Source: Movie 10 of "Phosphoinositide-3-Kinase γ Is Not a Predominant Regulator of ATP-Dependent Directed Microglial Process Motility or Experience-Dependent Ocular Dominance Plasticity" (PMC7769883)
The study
The authors image microglia by two-photon microscopy in acute cortical slices and in living mice, and use drugs and knock-outs to test which signals downstream of the ATP/ADP receptor P2Y12, in particular the lipid kinase PI3Kγ, act in microglial responses to ATP and to focal injury.

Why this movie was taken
It tests the part played by actin. Slices from Cx3cr1-EGFP/+ mice (microglia green) were pretreated with, and kept in, cytochalasin D (1 µM), an actin polymerization inhibitor. Labels show two experiments: first focal ATP release (a brief puff of 1 mM ATP with rhodamine dye from a glass pipette), later focal laser injury, which leaves a bright autofluorescent core. The segments appear to run one after the other, with the clock restarting; whether other segments lie between is unsure. Frames are maximum projections of about 20 µm of tissue, 1 min apart, for about 30 min per experiment. Scale bar 20 µm.

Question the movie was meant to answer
With actin polymerization inhibited, what do microglia and their processes do after a local ATP puff and after a laser injury?

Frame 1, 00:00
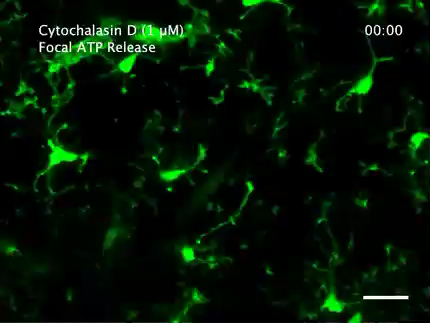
Microglia, the resident immune cells of the brain, tile this slice of mouse cortex, each holding a territory with fine branches that normally extend and retract over minutes to sample the tissue. EGFP made from the Cx3cr1 locus fills their cytoplasm, so the signal reports cell shape, not actin or signalling. Compact cell bodies carry a few primary processes here, some long and thin. The many detached-looking pieces between them are probably branches of cells whose bodies lie outside the 20 µm projection. The elongated labelled structure near one edge may be a perivascular macrophage or a microglial cell lying along a vessel, since Cx3cr1 marks both.

In untreated tissue, ATP and its product ADP act on P2Y12, a Gi-coupled receptor, and processes converge on the source within minutes, thought to be driven by actin polymerizing at their tips. Cytochalasin D caps the barbed ends of filaments and blocks that growth, so the puff asks whether a cell can still respond to the gradient without it.

At time zero no rhodamine cloud is evident and processes point in various directions, with no shared target. Branches persist despite the drug, though some look sparse and stubby; without an untreated control, I cannot attribute that to cytochalasin.

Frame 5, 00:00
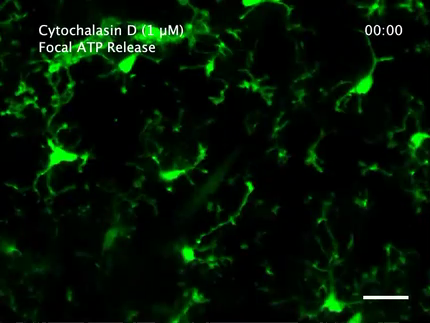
The microglia have not moved. The clock stays at 00:00 and every cell body and primary process keeps its place, so this is one held time point and says nothing about motility or the response to ATP. A faint, blurred oblique streak near one upturned process, ending at the edge of a central gap, is probably the ATP pipette. No rhodamine cloud is evident, so there is still no sign that the puff has been delivered.

The held image does resolve finer arbors, which corrects my earlier remark: some branches that looked sparse and stubby were poorly resolved in the first compressed frame. Thin secondary branches and small tip swellings are now clearer on several cells, so these microglia are still ramified in cytochalasin D. That fits work in other cells, where existing processes can be supported by microtubules while new protrusion depends more on actin. Microtubules are not labelled here, so that explanation is a guess. These arbors are the baseline against which any convergence on the ATP source should be judged.

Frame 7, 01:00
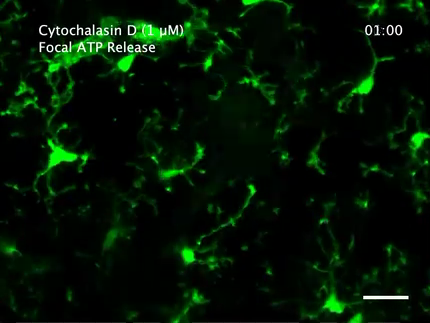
The ATP puff has probably just been delivered, and the microglia so far register it as a push rather than a response. Branches around the central gap shift outward by about 1 to 2 µm: the nearest cell's upturned process moves away on one side, detached branches move away on the opposite side, and the tip of the long process below moves away too. Cells farther out move less than a micron. Neighbouring pieces move together and keep their shape, which fits injected fluid displacing tissue better than active retraction, though a small contribution from retraction cannot be excluded.

A faint haze now fills that gap. The study's vehicle-treated slices show a similar but stronger haze just after the puff, so it is probably ejected dye reaching the EGFP channel. The oblique streak of the pipette has nearly vanished, as if the pipette had emptied of dye or shifted.

No process has grown toward the gap. One minute is too early to credit cytochalasin D, because convergence in untreated slices develops over several minutes.

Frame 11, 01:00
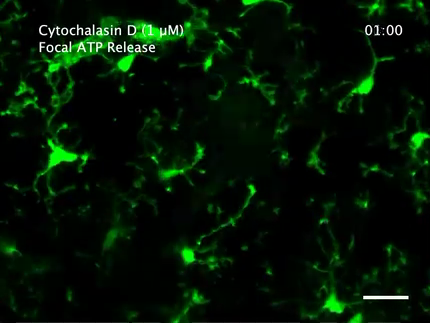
The microglia show no change, because the clock is still at 01:00 and every process and tip around the faint hazy gap sits exactly where it was. This is the same time point held, so it cannot tell us whether the outward displacement relaxes, as a passive push by injected fluid probably would, or persists or grows, as active retraction might. Nor does the stillness count as evidence that cytochalasin D has stopped motility. The next minute is the first that can separate these readings: the upturned process of the nearest cell and the tip of the long process below the gap are the ones to follow, since both end close to the presumed ATP source.

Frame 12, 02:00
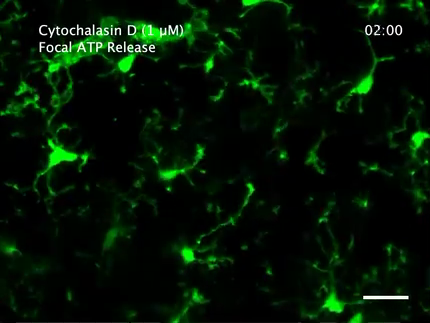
The tissue around the presumed ATP source is partly springing back, which strengthens the reading that the earlier outward shift was mainly a passive push by injected fluid. Microglial branches above the gap, on its far side and at the tip of the long process below all move back toward it by roughly 0.7 to 0.9 µm, about a third to two thirds of their outward shift, largely as whole pieces. The small cell body above moves back with them, which process growth alone would not produce. The recoil is uneven: the nearest cell's upturned process regains only about a quarter of a micron.

The haze has faded, as expected if ejected dye is diffusing away. ATP is probably diffusing too and being broken down to ADP by ectonucleotidases, but neither is reported here.

No process clearly lengthens toward the source. One dim thread on the far side may reach slightly further inward, but it is too faint to call extension. Two minutes is still early, so this is not yet evidence of a cytochalasin D block.

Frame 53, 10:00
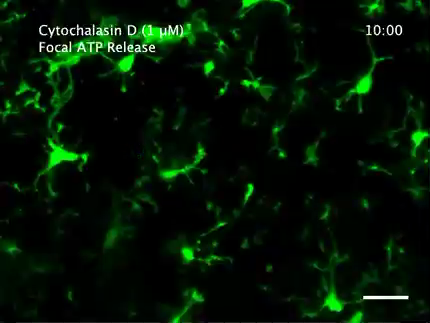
Ten minutes after the start, the microglia are still not sending processes to the presumed ATP source. In the study's vehicle-treated slices, tips crowd around the source by about 5 to 7 minutes and are packing into a compact cluster by 11 to 13. Here the nearest cell's upturned process and the tip of the long process below stay within about a micron of their 02:00 positions, and the central gap remains open. A dim patch inside it connects to no visible process. This fits a need for actin polymerization at advancing tips. The haze and push at 01:00 make complete failure of ejection unlikely, though a weak dose of ATP remains possible.

The cells are not frozen. The small cell above the gap loses sight of its side process and looks more compact, its neighbour's separate branches merge into a fan, and a detached branch between them and the gap draws its foot back by about 3 µm. The end of the long process thickens into a club by 03:00 to 05:00, then shortens from about 10 to 8 µm with its tip in place. Lost actin support could explain such reshaping, though focus drift or compression may add to it and probably accounts for the break in the long process. None of these changes shares a direction toward the source.

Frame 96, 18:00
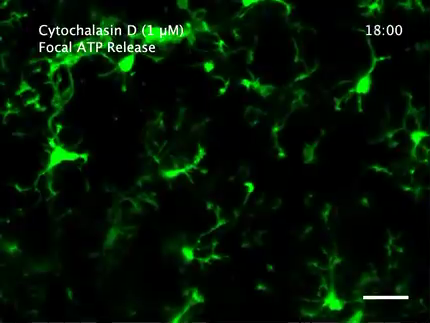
Eighteen minutes after the start, the microglia still have not converged on the presumed ATP source. The central gap stays open, and the nearest cell's upturned process keeps almost the same reach and position. The late response I would expect if cytochalasin D merely slowed the processes has not appeared so far, although failed delivery is still possible.

The processes do keep reshaping locally. The elongated tip of the long process below the gap gathers, mostly by 13:00, into a hooked knob on a thin stalk, without advancing. The small cell body above becomes a little smaller and rounder. Membrane and cytoplasm may be pooling where actin no longer supports fine protrusions, but twisting or a small focus shift could look similar.

Several fine links between branches also become visible without their ends moving. They are more likely better resolved than newly grown, so some of the twig loss I noted at 10:00 was probably compression rather than simplification of the arbor.

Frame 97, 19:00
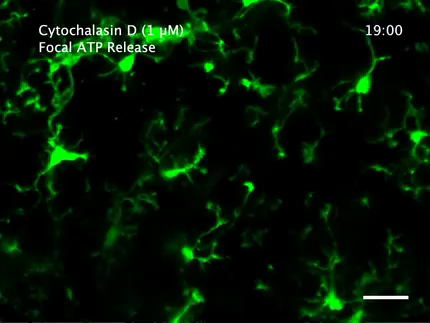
The microglia hold their arbors almost still over this minute, with no turn toward the presumed ATP source. The nearest cell's upturned process, the hooked knob below the gap and the blunt arm of the large triangular cell all keep their reach to within about a micron. In untreated tissue, surveying tips often move by about that much per minute, so this stillness hints that cytochalasin D also dampens routine surveillance, which failed ATP delivery would not explain. One minute is too short to establish that, and compression can hide small movements.

Fine twigs sharpen together in cells far apart, so this is recovered image detail, not synchronized growth. Faint signal now appears between the hooked knob's stalk and the rest of the long process, supporting the view that its apparent break was an imaging effect and that the process was never severed.

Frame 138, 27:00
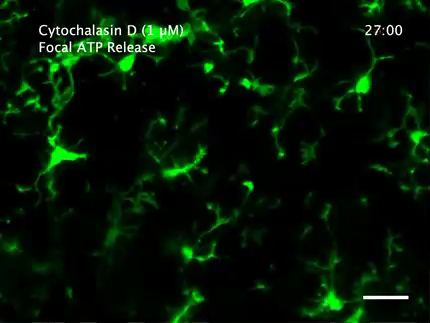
The microglia reach 27 minutes without converging on the presumed ATP source, and their larger processes are nearly static. The nearest cell's upturned process, the hooked knob below the gap and the large triangular cell's blunt arm keep their reach to within about a micron over eight minutes. This strengthens the hint from the previous minute that routine surveillance is dampened too, since surveying tips in untreated tissue would normally remodel visibly over this time. Blocked actin assembly at the tips probably explains both deficits, though poor slice health or failed ATP delivery could contribute. Cell bodies still hold their EGFP, so there is no sign of gross membrane rupture.

The thinnest branches fade or look broken in several cells, with no bias toward or away from the gap. Because sharpness has fluctuated before, I would not call this retraction. The hooked knob has neither advanced nor been reabsorbed, so that local reshaping has largely stalled.

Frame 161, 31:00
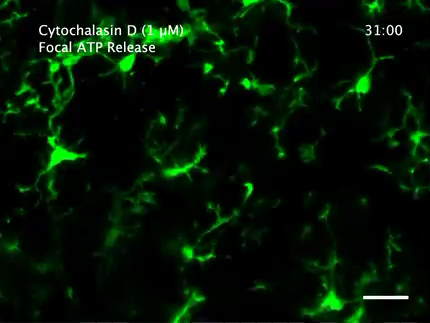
The microglia end the ATP recording, at 31 minutes, without ever converging on the presumed source. The nearest cell's upturned process keeps its reach and curve, the large triangular cell's blunt arm is unchanged, and no branch enters the central gap. A response that was only delayed should have shown by now. Blocked actin assembly at the tips remains the likeliest cause, although ATP delivery was never seen directly.

The hooked knob below the gap looks slimmer at the last minute, and its stalk now reaches almost to the long process. The knob itself stays within about a micron, so this is more likely a thin connection becoming resolved than new growth. Twigs on distant cells sharpen at the same time, so much of the fading I noted at 27:00 was probably imaging rather than arbor loss. These microglia thus keep their existing branches for half an hour in cytochalasin D, while directed extension is absent.

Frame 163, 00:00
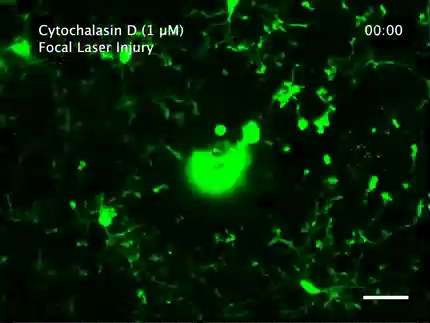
Laser injury now gives the microglia a new challenge in what appears to be a different field: the clock has restarted and no cell matches the ATP recording, so the differences between the two are not movement. Damaged cells around the lesion should leak ATP and other signals, so this source does not depend on a pipette. That makes it a useful check on the failed-delivery explanation, although ATP is again not reported.

The lesion core, about 25-30 µm across, is mostly autofluorescence from burned tissue and not gathered microglia. Two round bodies at its border could be injury debris or swollen, damaged cells. Several surrounding microglia look stubby, with rounded fragments especially on one side; with no pre-injury view, I cannot separate laser damage from cytochalasin D, and compression may hide their fine twigs.

One thin process already points at the core from close by. It is part of the baseline, not a response. In untreated tissue, processes would be expected to close around such a lesion within roughly half an hour.

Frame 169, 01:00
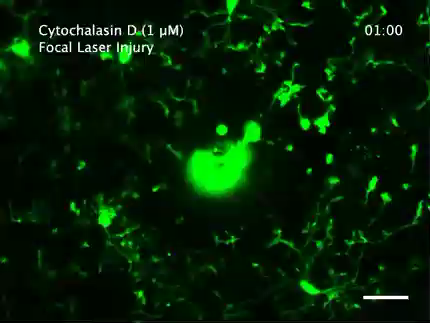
The tissue around the lesion is pushed gently outward, while the microglia show no directed response yet. The push is strongest on one side, where the rounded pieces move about a micron away from the burn with little change in shape; pieces near the core on the other sides move about half a micron outward. The ramified cell behind the rounded pieces shifts by less than half a micron, and more distant cells mostly move less. Neighbours moving together, away from the burn on every side, fit passive displacement better than separate retractions or local drift. Swelling of damaged tissue is a likely cause; the bright core itself does not widen.

The thin process pointing at the core has not advanced, but one minute is too early to credit cytochalasin D.

Finer detail within the held first time point corrects my last note: microglia farther from the lesion still carry long, branched arbors. Stubby and rounded forms cluster beside the burn, so local laser damage probably contributes to them more than the drug alone.

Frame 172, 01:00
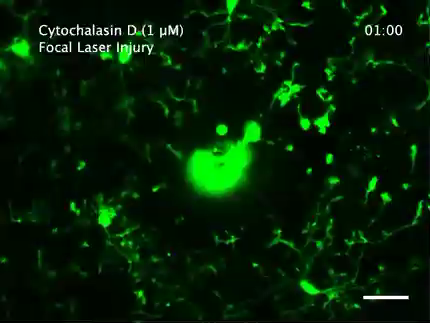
The microglia and the burned tissue show no change, because the clock is still at 01:00 and every cell body, process and rounded piece stays in place. This one held time point cannot show whether the outward displacement beside the lesion is still growing, as continued swelling would make it, or has already stopped. It also gives no evidence about whether cytochalasin D blocks the injury response.

A few faint branches on the side of the thin process that points at the core become slightly clearer without moving, which is recovered image detail and not growth. That process and the ramified cell behind the rounded pieces remain the most informative to follow, since both lie close enough to the burn to respond early to any ATP leaking from it.

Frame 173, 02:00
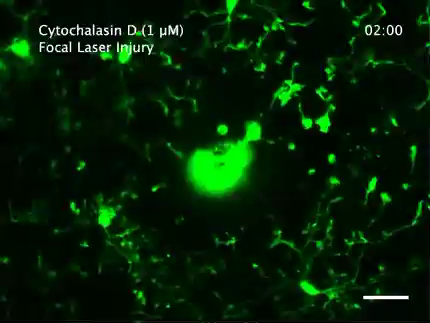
The injured tissue is still being pushed outward, with no sign yet of microglia responding to the lesion. On the most affected side, the rounded pieces nearest the burn move about another micron away from it, mostly keeping their shape, and the round cell with a thin tail shifts as a unit by about as much. Pieces near the core on the other sides move outward by about half a micron, while the ramified cell shifts by half a micron or so and more distant pieces barely move. A shift that points outward all round and fades with distance argues against whole-field drift and for local swelling. Damaged cells taking up water is a probable cause, though gas or heat effects of the burn are possible. Unlike the ATP puff, which partly recoiled by 02:00, this push is continuing, as an ongoing source would make it.

The thin process pointing at the core shows no clear advance, and no other branch has turned inward. Two minutes remains too early to attribute that to cytochalasin D, and outward tissue movement could mask a very small extension.

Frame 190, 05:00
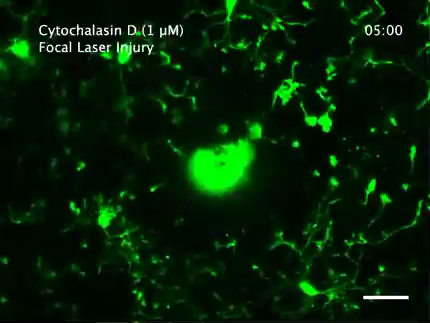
The injured tissue is still swelling outward on all sides, but more slowly, while the microglia send nothing toward the lesion. The rounded pieces nearest the burn on the most affected side move roughly 2 µm away over three minutes, compared with about 1 µm in the previous minute, and pieces on the other sides move about 1 µm, so the push is probably nearing its limit. The round cell with a thin tail is carried along until it touches its neighbour, which shifts less. The ramified cell moves by under a micron, so the contact probably reflects uneven displacement, not attraction between cells. The study's vehicle-treated slice shows a push of similar size, so the drug is not needed to explain it.

The two round bodies at the core's border gradually dim, and the link joining the larger one to the core thins. This fits blebs or dying cells losing their fluorescent contents, although bleaching or movement out of the projection is possible.

The thin process pointing at the core has not advanced; its inner end is carried slightly outward. Processes are also not yet closing in by this time in the vehicle-treated slice, so their absence here is not yet evidence of an actin requirement.

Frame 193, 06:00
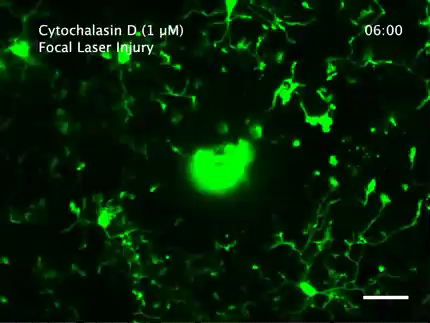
The push from the injured tissue has nearly stopped on most sides, while the microglia still send no clear process to the lesion. The rounded pieces nearest the burn move only a few tenths of a micron or less this minute, which supports the earlier reading that local swelling was approaching its limit, although one branch on another side still moves outward by about 0.7 µm.

The round cell with a thin tail shifts slightly further and flattens against its neighbour, so the two now look continuous. They are probably pressed together or overlapping in the projection; cytoplasmic fusion cannot be judged from this. The two round bodies at the core's border keep dimming, and the larger one now looks smaller and separate from the core, as a blebbing or dying cell losing its contents might.

A nearby ramified cell shows a faint tip directed roughly toward the burn, but twigs sharpen on distant cells too, so it is more likely resolved than grown. The thin process pointing at the core does the opposite of extending: its inner end draws back by about a micron and the process pinches into a larger and a smaller bead, as an injured process rounding up would. With the outward push nearly over, tissue movement is now less likely to be masking extension.

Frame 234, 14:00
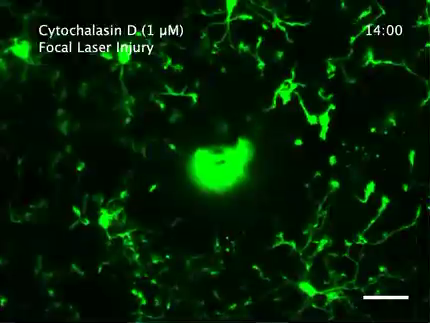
The microglia still send no processes to the lesion at 14 minutes. In the study's vehicle-treated slice, tips have by then gathered into a ring about 43 µm from the lesion's centre that is starting to close; here no such ring forms. The nearby ramified cell's faint inward tip has not advanced. The thin process pointing at the core instead collapses into a single round bead by about 11:00, its inner end withdrawing about another 2 µm while its outer bead fades. This strengthens the case for an actin requirement, because the injury needs no pipette, although released ATP is still not seen.

Damage continues beside the burn. Of the two round bodies, the larger is mostly gone by 09:00 and the smaller persists only as a faint ghost. A small branched piece on another side loses its bridge and appears as separate dots by 11:00, which could be breakage or a small loss of focus.

The pressed-together pair starts to part at 13:00 to 14:00 along a narrow seam while the neighbour elongates, though not toward the core, so fusion is unlikely. The round cell's tail now appears continuous with the ramified cell, so my "round cell" may instead be a swelling on that cell's process. Some reshaping therefore persists in cytochalasin D, without direction toward the injury.

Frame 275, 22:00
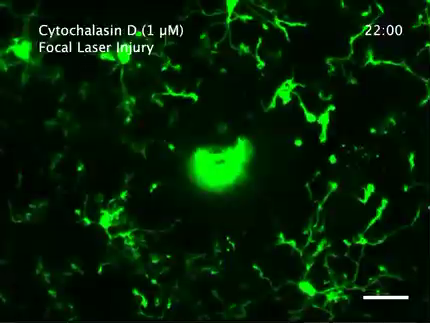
The microglia still send nothing into the lesion's surroundings at 22 minutes. In the study's vehicle-treated slice the ring of tips has by then closed to within about 30 µm of the lesion's centre, so a merely slowed response looks less likely here. The dark zone beside the core stays open, and the swollen process and its elongated neighbour keep their places, joined only across a narrow seam. The bead left by the thin process beside the core also stays put. Needing actin assembly at advancing tips remains the best explanation, although neither ATP release nor slice health is tested here.

The nearby ramified cell's inward tip does reshape: by 20:00 its end has become a fine hook, which persists and bends sideways rather than toward the burn. Membrane at that tip can therefore still move, perhaps through residual actin, microtubules or slack in the process, but without guidance toward the injury.

A cell on the opposite side now shows a long thin branch reaching below the core. Its far end was already faintly present at 14:00, so it is better resolved, not newly grown. Meanwhile, two parts of the broken piece look joined again as a short curved thread, which argues against steady disintegration.

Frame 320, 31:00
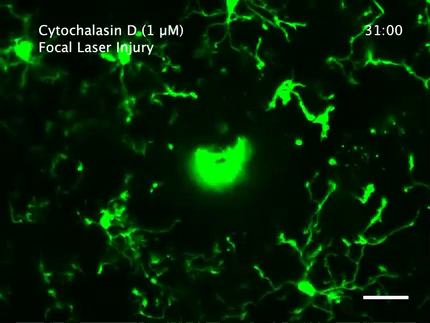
The microglia end the injury recording at 31 minutes without enclosing the lesion. The dark zone around the core remains open, and the long branch from the opposite cell ends where it did at 22:00. In the study's vehicle-treated slice, by contrast, tips are packed against the core at this time. Because two kinds of stimulus failed to draw processes in, a failed ATP puff alone no longer explains the result. Blocked actin assembly at the tips is the best account, although slice health and injury signals were not measured here.

Slow local reshaping continues. The swollen process and its neighbour close the seam between them as the bulge flattens and the neighbour broadens; whether they are joined or only overlapping is unclear. The nearby ramified cell's fine hook shortens into a blunter tip, without advancing toward the burn. Residual actin or membrane tension might drive both changes.

The small broken piece keeps its parts and its brightness, so it is not progressively degenerating.

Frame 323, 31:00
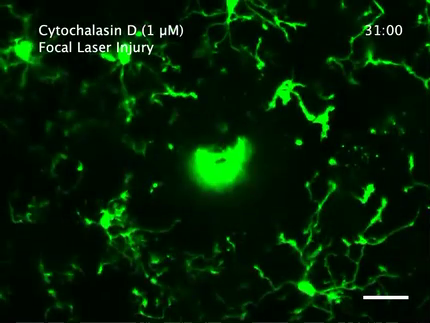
The microglia show no change, because the clock is still at 31:00 and this is the final injury time point held. Every branch, the fragment dots and the open dark zone around the core stay exactly in place, so the stillness adds no evidence about motility.

The end state shows that these cells keep branched arbors beyond the burn, yet none has closed around it. It cannot show which step failed. P2Y12 may still sense ATP and ADP and signal through PI3Kγ, with cytochalasin D stopping only the actin assembly that would push tips forward. That is the simplest guess, but EGFP reports shape alone, so a loss of sensing or of polarised signalling would look the same. An untreated slice shows what is missing but not why; a readout of signalling, such as calcium or PI3K products, would be needed to separate these.

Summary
Microglia survey cortex with branched processes. In untreated tissue, ATP and ADP act on P2Y12 and processes converge on the source within minutes, probably driven by actin assembly at their tips. Here cytochalasin D blocks that assembly, and Cx3cr1-EGFP reports cell shape only.

At the presumed ATP puff, a brief haze filled a central gap and branches around it shifted outward by 1 to 2 µm at 01:00, then partly recoiled by 02:00, probably pushed by fluid. No process then entered the gap through 31:00. Larger branches kept their reach, although one tip gathered into a hooked knob by about 13:00.

After laser injury in what appears to be another field, tissue moved outward on all sides of the burn, most on one side (about 5 µm), slowing by 05:00 and nearly stopping on most sides by 06:00. The study's vehicle-treated slice shows a similar push, so it does not need the drug. Two round bodies at the core's border faded, the larger mostly by 09:00. The thin process nearest the core collapsed into a bead by about 11:00. Some nearby processes reshaped, but none closed around the core by 31:00. Branched arbors persisted in both experiments; fine twigs that seemed to appear or vanish were mostly image detail.

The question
With actin polymerization inhibited, microglia kept their branches and some local reshaping but did not send processes to the presumed ATP source or to the laser lesion. The clearest evidence is the open gap at 10:00, 18:00 and 31:00 after ATP, and the open zone around the core at 22:00 and 31:00 after injury. In the study's vehicle-treated slices, tips pack around the ATP source by about 11 to 16 minutes, and a ring of tips closes on the lesion between about 14 and 31 minutes.

The movie shows the missing convergence clearly for injury and somewhat less securely for ATP, because ATP itself is not seen and the haze was weaker than in the vehicle slices. In hippocampal slices, cytochalasin D at 10 µM also nearly abolished both surveillance and convergence on a laser lesion (PMC12993954). The causal question is answered partly: without a signalling readout, blocked tip extension cannot be separated from lost sensing or poor slice health. Arp2/3 inhibition spared convergence in that work, so the actin needed may be built in another way.

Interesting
First, a rounded swelling and its neighbour beside the lesion touch by 05:00, part along a narrow seam from about 14:00, and by 31:00 form a slimmer, apparently continuous process with the ramified cell. This could be a beaded process recovering its shape without normal actin assembly. Confidence is low to moderate, since overlap is possible; membrane labelling, z-stacks and a microtubule inhibitor would test it.

Second, the outward push after injury builds over about six minutes and does not recoil, whereas the puff's push partly recoils within one. Damaged cells may be swelling with water, which could also alter the spread of ATP. I am confident of the displacement but not its cause; a dye in the extracellular space and changed osmolarity would test it.

Third, tips bend or knot without advancing, as in the hooked knob and the hook at 20:00. Tip remodelling and net extension may be separable. Confidence is low; faster imaging with actin and microtubule reporters, plus drug washout, would help.

